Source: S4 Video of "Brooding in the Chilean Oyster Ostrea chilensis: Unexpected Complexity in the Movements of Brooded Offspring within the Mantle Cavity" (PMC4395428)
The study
The authors put an endoscope (2.5 mm tip) through a small hole cut in the shell of living adult oysters and film the pallial (mantle) cavity, in brooding and non-brooding animals, to follow how food and brooded young are transported on the gills, in the dorsal and ventral food grooves and near the labial palps.

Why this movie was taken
It is one of the recordings of females brooding early embryos (no shell or very early shell, 2-4 weeks of incubation, mean size about 275 µm). Oysters were kept in seawater at 17-18°C with the microalga Isochrysis galbana, and filmed once pumping had begun. Single round endoscope view in white (xenon) light, with no fluorescent marker; the pale round bodies are embryos. On-screen text includes a title and the labels Anterior (top) and Posterior (bottom). Gill parts are not labelled in the frames seen. No scale bar or clock is visible, and frame interval and playback speed are not stated.

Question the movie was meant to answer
Do the embryos move inside the mother's pallial cavity, and if so, along what paths and in which directions?

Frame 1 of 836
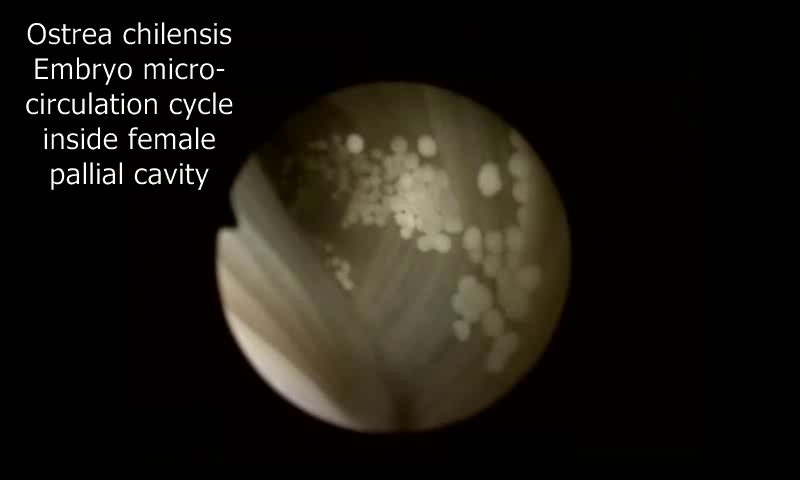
A female Chilean oyster is holding her brood in the pallial cavity, the water space between the mantle lobes that also houses the gills. In oysters generally, lateral cilia on the gill filaments pump water through the gill, while frontal cilia carry captured particles to the dorsal and ventral food grooves and then anteriorly to the labial palps, which sort them for ingestion or rejection. In a brooding female this same machinery has to deal with early embryos, about 275 µm across and far larger than microalgae. With little or no shell, they are probably carried mainly by maternal cilia and currents, though their own ciliary swimming could contribute. The recording asks whether they move, and along which routes.

At this moment dozens of pale, rounded embryos, probably opaque with yolk, lie in a dense group between and over striated folds that look like gill lamellae, the stripes fitting rows of filaments. Others form looser clusters and a row along a neighbouring tissue margin, probably gill or mantle. Their differing apparent sizes mostly reflect distance from the endoscope rather than stage. The brood is therefore unevenly distributed, and many embryos appear separate rather than bound in one mass, so transport is possible, but a single frame cannot show motion or direction.

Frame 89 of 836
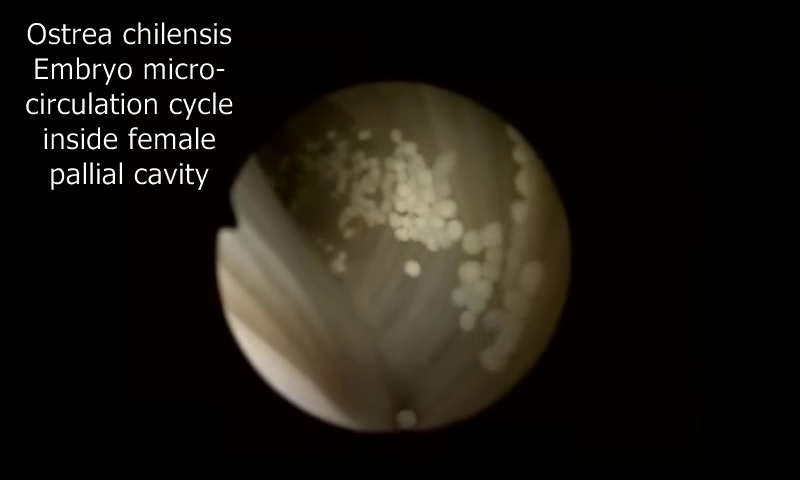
The embryos do move inside the mother, and individuals travel independently rather than the brood shifting as one mass. One embryo passes over the dense group toward the posterior, clears its edge, then slows and settles on the striated, gill-like surface, where it barely moves afterward. Another travels posteriorly more slowly beside the group and joins the cluster near the tissue margin, while a third merges into the main group. Most of that group only shuffles locally.

The opposite direction is in use too. A small clump lying in the furrow where the folds converge creeps anteriorly by between one and two of its embryos' diameters, and a single embryo comes into view at the furrow's posterior end and edges anteriorly. The furrow is therefore probably a transport tract of its own, separate from the posterior-going paths over the gill.

These stop-and-go paths suggest that embryos are carried by local water flow or maternal ciliary tracts and stall when they touch tissue or neighbours. Their own cilia could still contribute; the beating itself is not resolved. Two directions hint at a circuit, but no embryo has been seen passing from one path to the other.

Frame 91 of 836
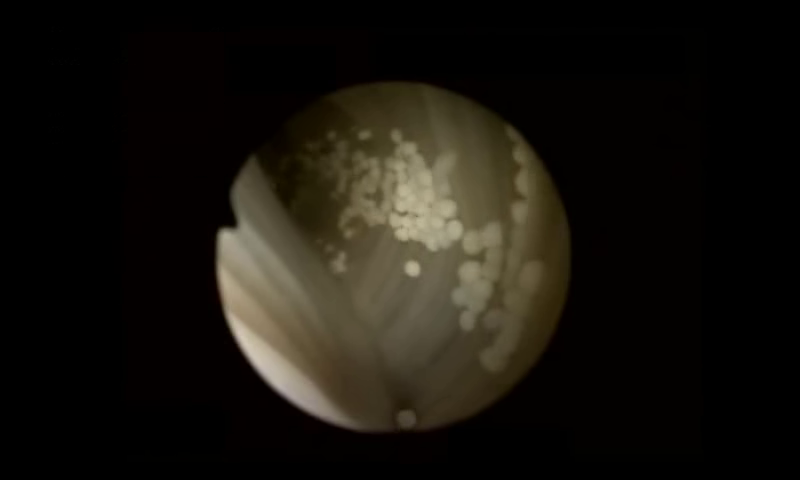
The brood shows no movement over these two frames, but they repeat essentially the same picture, so the stillness says nothing about the pace of carriage. The lone embryo is still where it settled on the gill-like surface, the one at the posterior end of the furrow is where it was last seen, and the dense group and the clusters along the tissue margin keep their arrangement.

The steady, small-scale carriage by cilia or local currents seen up to now therefore neither gains nor loses support. It also remains open whether the lone embryo is held against the tissue or only pausing.

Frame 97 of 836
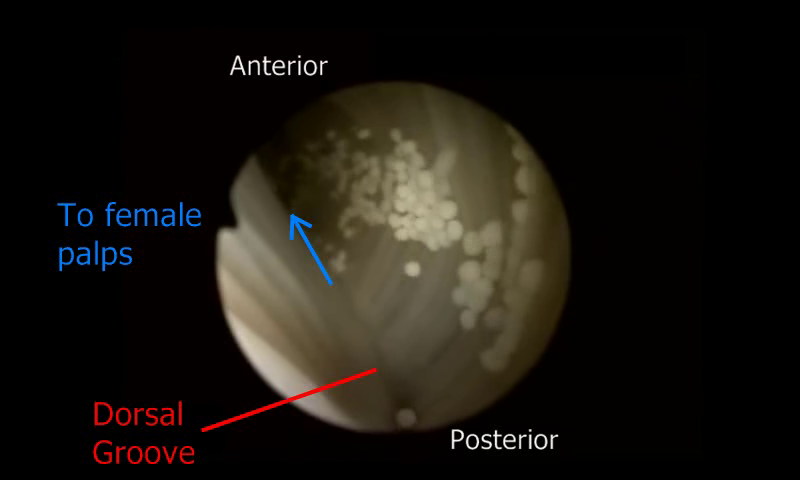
The brood hardly moves here, and every embryo, including the lone one on the gill, keeps its place. The interval is too short for carriage at the pace seen so far to show, so this does not mean that the cilia have paused.

The new information is anatomical: the furrow where the striated folds converge is the dorsal food groove, and the authors mark the way to the mother's palps as anterior along it. The striations running into it fit gill filaments meeting at the lamellar bases. In oysters generally, dorsal-groove cilia carry captured particles anteriorly to the palps, often suspended in flowing water rather than bound in a mucus cord.

The label gives a meaning to the two anterior movements seen before. Both the small clump further along the furrow and the embryo at its posterior end lie in or close to this tract, and both moved the way the arrow points, so they were probably already being carried in the groove. Their steps were short, and arrival at the palps is not in view.

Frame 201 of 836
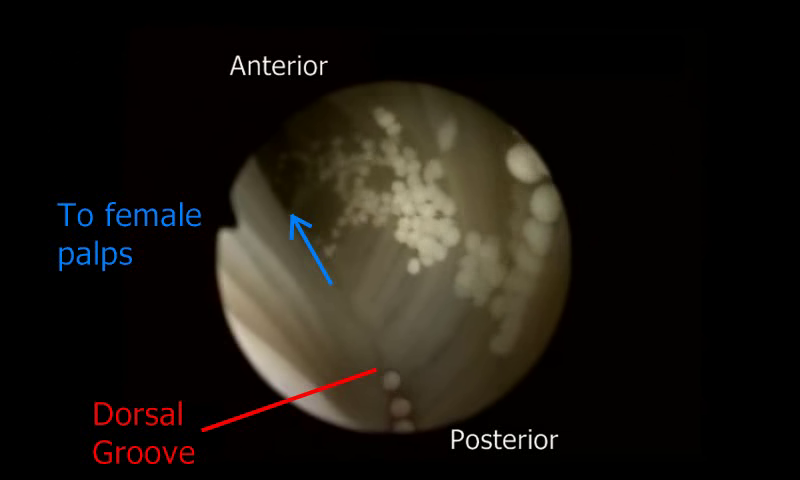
The dorsal food groove carries embryos anteriorly, toward the mother's palps. The embryo waiting at its posterior end advances by roughly two of its own diameters, and two more enter behind it in single file. Further along, the small clump keeps creeping the same way. This turns the earlier hints of return traffic into directed transport, probably driven by the groove's cilia and the water they move. The embryos stay distinct, and no mucus cord is visible, though clear mucus could go unseen.

Along the opposite tissue margin, embryos travel the other way: several enter from the anterior side and follow one another posteriorly, looking large because they pass close to the endoscope. Between these streams, the dense group creeps posteriorly until it meets the lone embryo, which hardly moves, so gill surface or neighbours probably hold embryos back there.

Opposite flows on separate tracts would suit a circulation that keeps the brood moving through the cavity, but no embryo has yet been seen passing from one stream to the other.

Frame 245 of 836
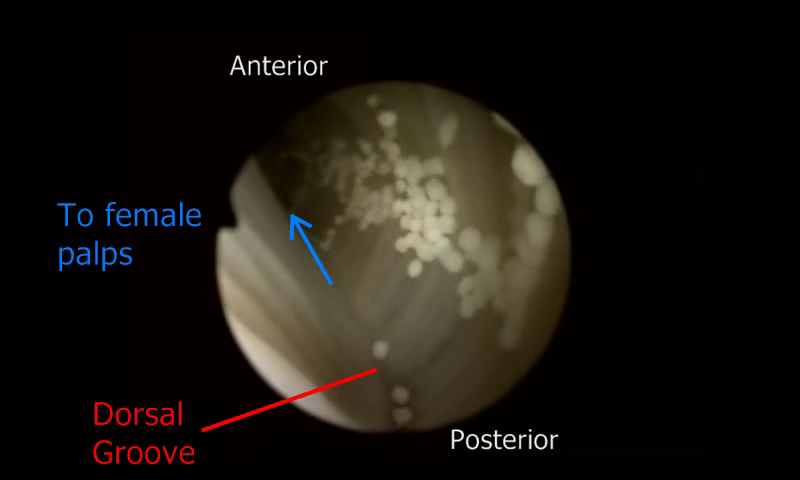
The dorsal groove keeps carrying embryos anteriorly, but not all at one speed. The leading embryo advances nearly two of its diameters toward the palps, while the two behind it, almost touching, move well under one, so the gap widens. This argues against all three being towed in one stiff mucus cord and fits separate embryos moved by cilia and groove water. The followers may be slowed by contact with the groove wall or each other.

Along the opposite margin, posterior traffic has largely stalled: the large near embryos hardly move, though another begins to appear behind them from the anterior side. The dense group loosens, and embryos at its posterior corner slide toward the marginal cluster, almost closing the gap, while embryos at that cluster's edge also shift posteriorly. The lone embryo stays on the gill, probably held by surface contact or slack flow. The group may thus feed the posterior stream, but no embryo has yet been followed from there into the groove.

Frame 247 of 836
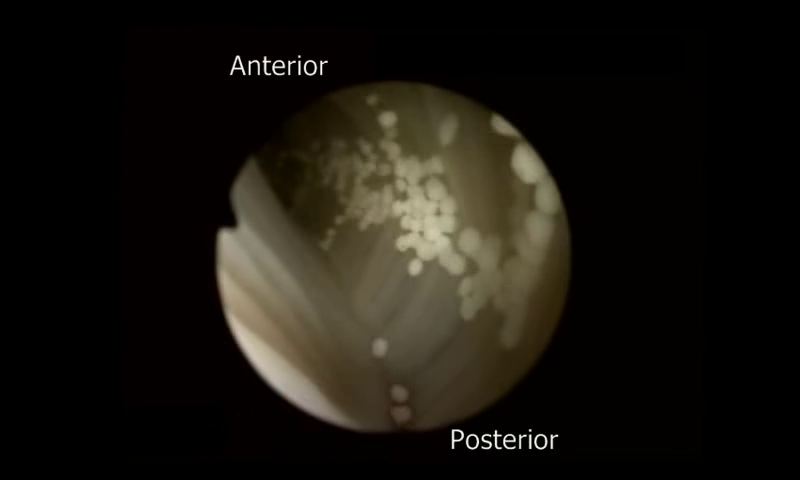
The brood keeps circulating in very small steps, and the clearest movement is in the posterior-going stream. The next embryo on the anterior side has come further into view behind the large near ones, which themselves hardly shift. Supply along this margin therefore continues although the embryos ahead remain slow, so they may bunch up where contact with tissue or neighbours probably slows them.

In the dorsal groove, the leader and the two followers each seem to edge anteriorly by a small fraction of a diameter. That agrees with continued transport toward the palps, but the step is too small to compare their speeds or to test whether the gap is still widening. The dense group and the lone embryo on the gill hold their places, and the gill folds do not shift, so nothing suggests that a maternal contraction is driving these movements. Continuous ciliary or water-borne carriage remains the likelier cause.

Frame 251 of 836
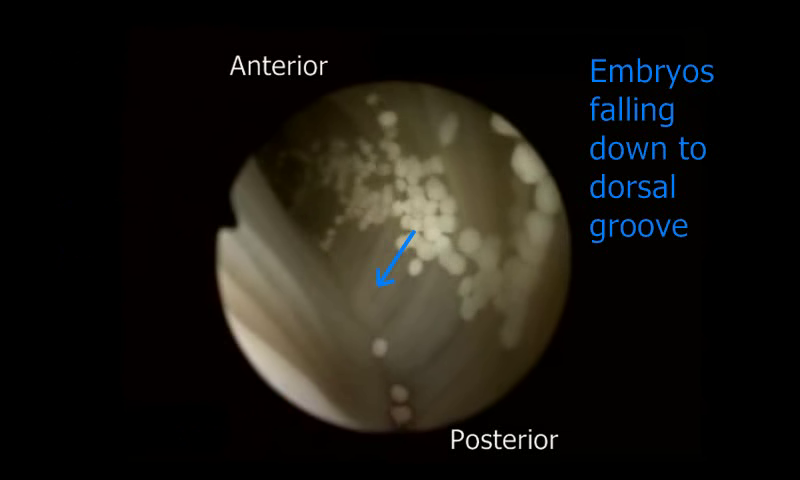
The brood shows no movement here: the embryos in the dorsal groove, the dense group and the marginal stream all keep their places. These few frames repeat one picture, so they say nothing about whether transport has paused.

The label adds the authors' reading of the route: embryos leave the dense group on the gill and fall obliquely, posteriorly, into the dorsal groove. The arrow runs roughly along the striations, so the gill filaments could guide them. In other oysters, cilia in the troughs between gill folds carry small particles to the dorsal grooves, but embryos this large may ride on the surface instead. "Falling" could therefore mean sinking, ciliary carriage or both.

This offers the missing link between gill surface and groove, and a second exit from the group besides the marginal cluster. No embryo has yet been followed along it; the three in the groove were first seen at its posterior end.

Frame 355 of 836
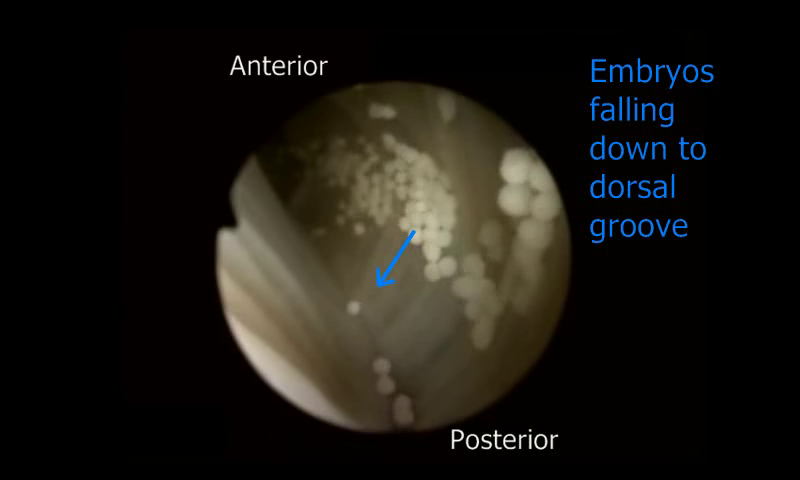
The dorsal groove keeps conveying embryos toward the mother's palps. The leader advances about three of its diameters at a fairly even pace and looks smaller as it recedes. The two followers gain about two diameters, so they lag further behind, while more embryos enter after them. This continuing single file fits steady ciliary and water transport, with each embryo's grip on the flow probably differing.

On the gill, the dense group stretches into a posterior tongue and takes in the lone embryo, which scarcely moved. An embryo also arrives from the anterior side and joins the group's anterior end, so the group is being resupplied. Along the margin, the large near embryos move posteriorly at first, then nearly stop, while the marginal cluster extends posteriorly.

No embryo is clearly seen detaching and travelling along the labelled path into the groove. The groove's recruits appear at its posterior end, so some probably descend further posteriorly or out of view.

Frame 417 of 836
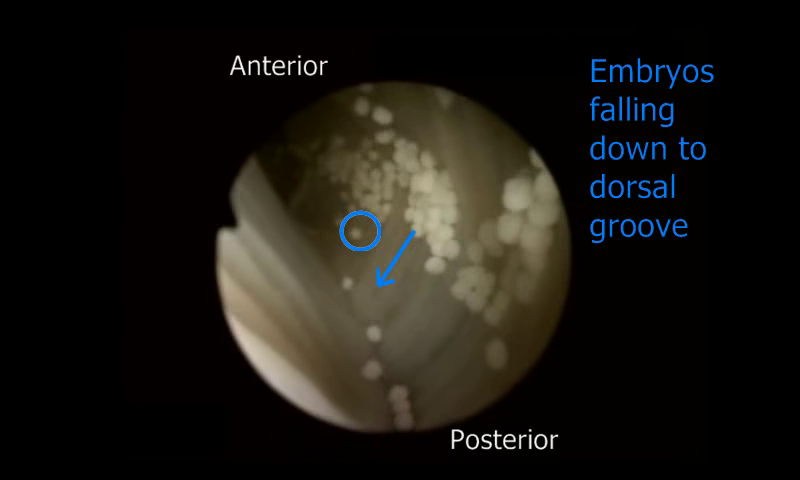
The groove keeps sending embryos toward the mother's palps, and the pair that travelled almost in contact now separates. The leader and the first follower each advance about two diameters, while the second follower gains little more than one. The leader's gap therefore no longer widens, so its earlier lead was not a fixed difference in speed; contact with the groove wall or local flow probably changes each embryo's pace. More embryos queue into the groove's posterior end.

The authors now circle an embryo just off the groove-facing edge of the dense group, evidently a candidate for the descent. It shifts posteriorly and toward the groove by less than one diameter, so its fall is not yet shown.

The group's resupply pauses. Beyond its anterior end a pair of embryos separates and drifts toward the groove side by about one diameter without joining, and the embryo at the tip stands off slightly. Along the margin, the large near embryos move posteriorly by about one diameter. One embryo detaches from the marginal cluster's posterior tip, then nearly stalls, again fitting release and drag by contact.

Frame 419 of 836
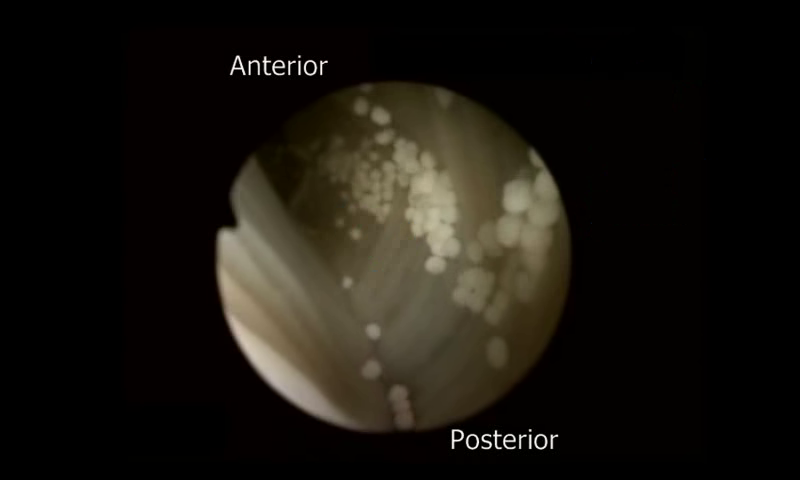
The brood hardly moved over these two frames. In the dorsal groove, the first follower may edge toward the mother's palps by a small fraction of its diameter, while the leader, the second follower and the queue at the posterior end stay essentially in place. That is compatible with continued slow ciliary and water transport, but too small a step to compare speeds.

The embryo that was circled remains just off the groove-facing edge of the dense group, so its descent is still not shown. With the circle and arrow gone, a second small embryo is clear beside it, previously masked by the circle. At least two embryos therefore lie loose at this edge, where they could be released one by one toward the groove, though neither has been seen to travel there. The dense group, the marginal embryos and the gill folds also hold their positions, giving no sign of a maternal contraction.

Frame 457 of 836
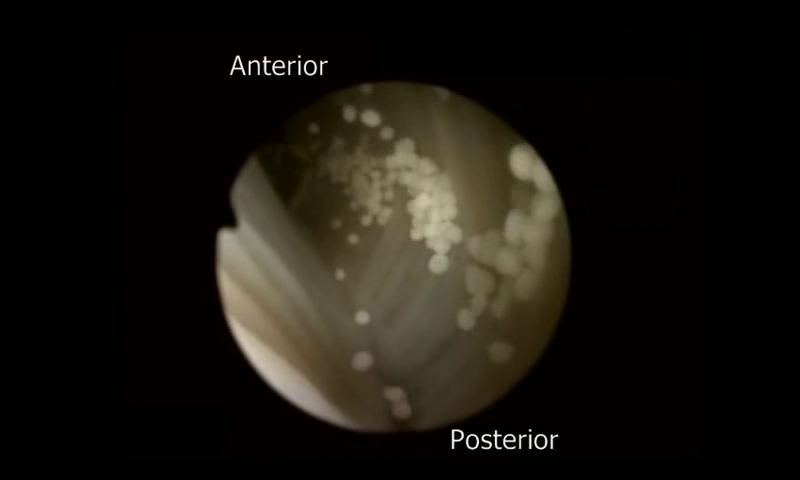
One embryo is leaving the dorsal groove file. The second follower drifts sideways as well as anteriorly, by rather less than one diameter, and now lies about a diameter off the groove line, toward the tissue facing the lamella. It keeps its apparent size while the embryos in the groove look smaller as they recede, so it is probably lifting toward the endoscope. Meanwhile the first follower advances more than one diameter toward the mother's palps and the leader about one, so the first follower gains on it. Differing local flow or grip on the groove would explain both the changing pace and the escape. The embryos queued at the posterior end mostly shuffle.

The formerly circled embryo slips posteriorly and toward the groove by about half a diameter, continuing its earlier drift, which fits a slow descent; the loose one beside it moves less.

The posterior-going margin stream resumes: a new large embryo enters from the anterior side, those ahead move about one diameter, and the marginal cluster rearranges, pushing an embryo out at its posterior edge. The group's anterior end takes in another embryo, while two more drift past toward the groove side.

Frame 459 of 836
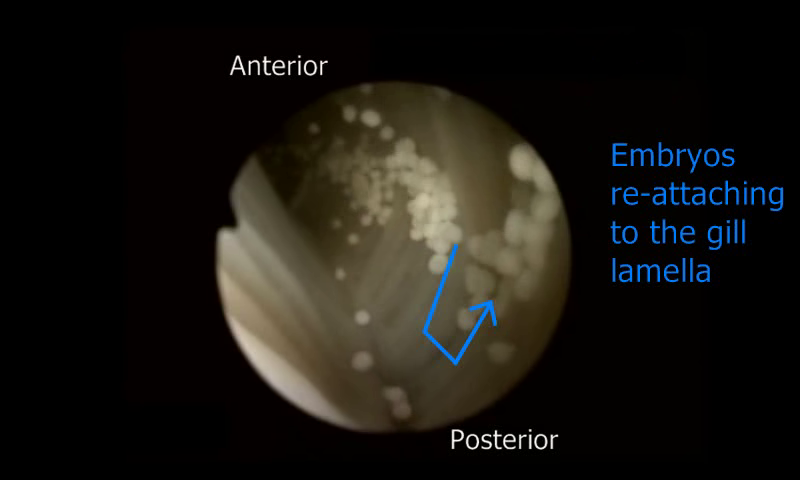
The brood shows no movement here: the groove file, the dense group and the marginal embryos all keep their places. The two frames repeat one picture, so this says nothing about ciliary activity.

The label adds a third fate for embryos leaving the dense group: besides entering the dorsal groove, some re-attach to the gill lamella. The arrow runs from the group's posterior tip toward the groove, bends away before reaching it, then turns anteriorly into the marginal cluster. That tissue, which I had left as gill or mantle, is therefore probably gill lamella.

The return leg opposes the posterior drift seen along this margin, so it may reflect a local eddy or a differently directed ciliary tract. "Re-attaching" probably means being held by surface cilia, perhaps with mucus, since no attachment structure is visible. Embryos have been seen sliding from the group toward this cluster, but none has yet been followed around the full loop.

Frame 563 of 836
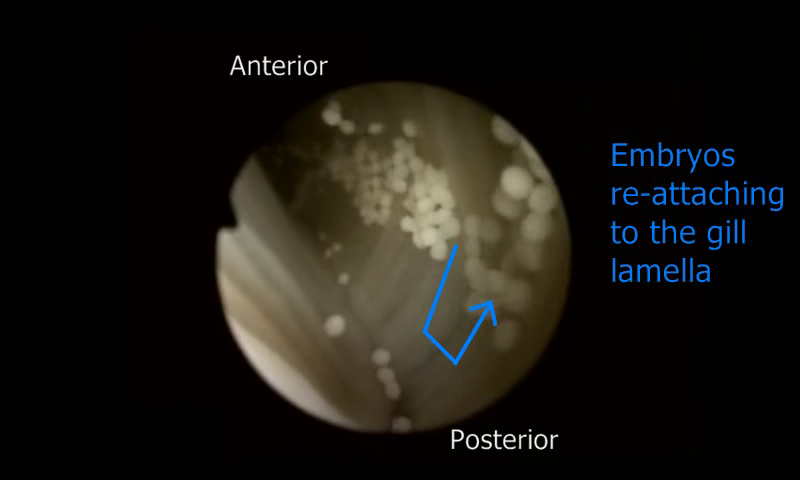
The descent from the gill now happens in view. The formerly circled embryo drifts obliquely across the lamella by about two of its diameters, posteriorly and toward the groove, while the leader comes up the dorsal groove to meet it, until the two nearly touch. The second loose embryo follows a parallel path further anteriorly, over about three of its smaller diameters. The movement is slow and smooth, so cilia, sinking or both could carry them, but this is the route the authors labelled.

In the groove, the first follower advances about four diameters toward the mother's palps, the queue about two, and another embryo enters posteriorly. The second follower also moves anteriorly, but alongside the groove, over a diameter off its line toward the facing tissue. It stays large and grows brighter, so it probably rides in overlying water or on that tissue.

On the lamella, the two stragglers at the marginal cluster's posterior tip creep anteriorly by up to about one diameter, and the nearer one closes up against the cluster. This fits the labelled return leg and suggests an eddy or an anteriorly directed ciliary tract. Large embryos still arrive from the anterior side and slow as they reach the marginal row. The dense group loosens, and an embryo beyond its anterior end drifts about two diameters toward the groove side, skirting it.

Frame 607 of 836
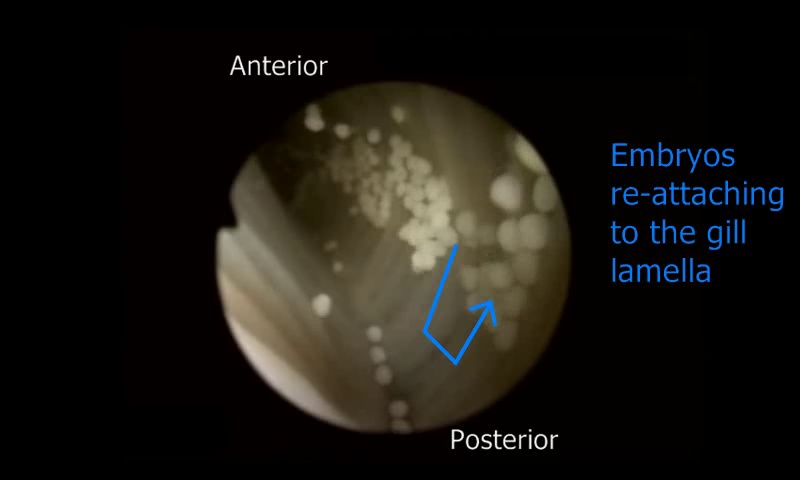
The embryo that descended from the gill now apparently travels with the dorsal groove. It touches the leader, stops moving posteriorly, and the two edge toward the mother's palps together by less than one diameter. A change of direction on reaching the furrow fits capture by the groove's cilia or water. Behind them, the first follower and the trio that has left the queue advance one to one and a half diameters, and another embryo enters posteriorly. The last of the trio lags slightly, again fitting individual carriage rather than a stiff shared cord. The stray second follower keeps pace alongside the groove, still off its line and looking larger.

The lamella is gathering embryos faster from its anterior side than it loses them posteriorly. Two large embryos in the marginal stream each move about two diameters posteriorly and come up against the cluster, with another entering behind them, while the straggler at the cluster's posterior tip stays put. Its anterior creep has stopped, so the return leg now looks intermittent.

The dense group's posterior tip extends again as embryos shift along it. One now projects toward the groove side but has not let go. Ahead of the group's anterior end, embryos skirt it toward the groove side by up to about one diameter.

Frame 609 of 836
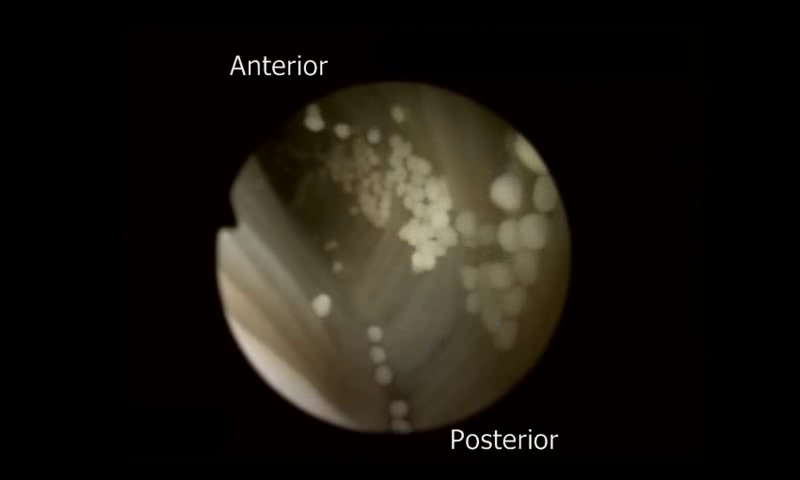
The brood made no measurable move over these two frames. The groove file, the dense group and the marginal embryos keep their places and the gill folds are still, so this says nothing new about the pace of ciliary transport.

With the authors' arrow gone, the striated lamella between the dense group's posterior tip and the groove is bare. No embryo was hidden in transit on the labelled re-attachment path, which fits occasional single releases better than a continuous stream at this moment. The embryo projecting toward the groove side still touches the group, so it has not been released.

Where the arrow began, the group's edge embryo lies almost against the first embryo of the marginal cluster. Embryos could probably pass directly between the two here without the longer loop, although they may sit at different depths and no such transfer is seen.

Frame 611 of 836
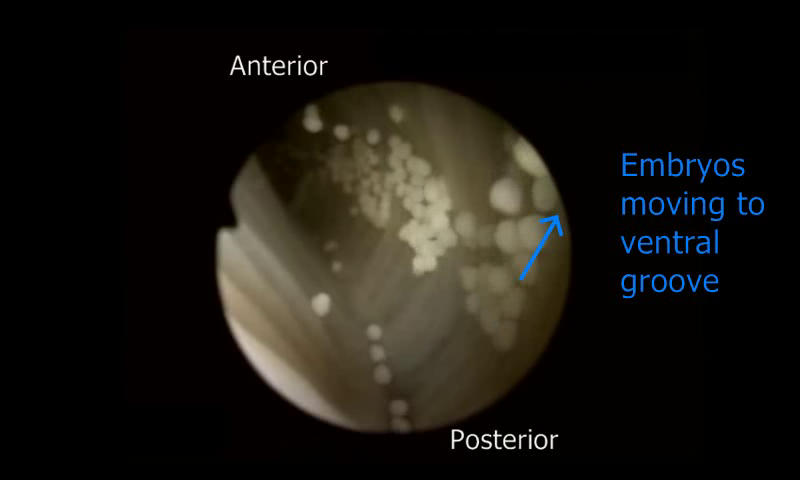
The brood advances only in very small steps. The dorsal groove file edges toward the mother's palps, the large stray embryo moves the same way beside it, and the nearest large marginal embryo slips slightly posteriorly, each by a small fraction of a diameter.

The authors' new label gives embryos on the lamella another exit, the ventral groove at the gill's free edge. Its arrow crosses the marginal cluster anteriorly and away from the dorsal groove, so the ventral groove itself probably lies out of view. In other oysters, cilia on the crests of the gill folds carry small particles ventrally, while those in the troughs carry them dorsally. Embryos need not follow that rule: in another recording of this study the authors label embryos passing ventrally along the principal filaments, between two folds. One lamella could supply both grooves, but what decides an embryo's route is open.

The stragglers' earlier anterior creep, which I linked to re-attachment or an eddy, could instead belong to this ventral tract. The large embryos have mostly moved against the arrow, however, and none has yet been seen reaching the ventral groove.

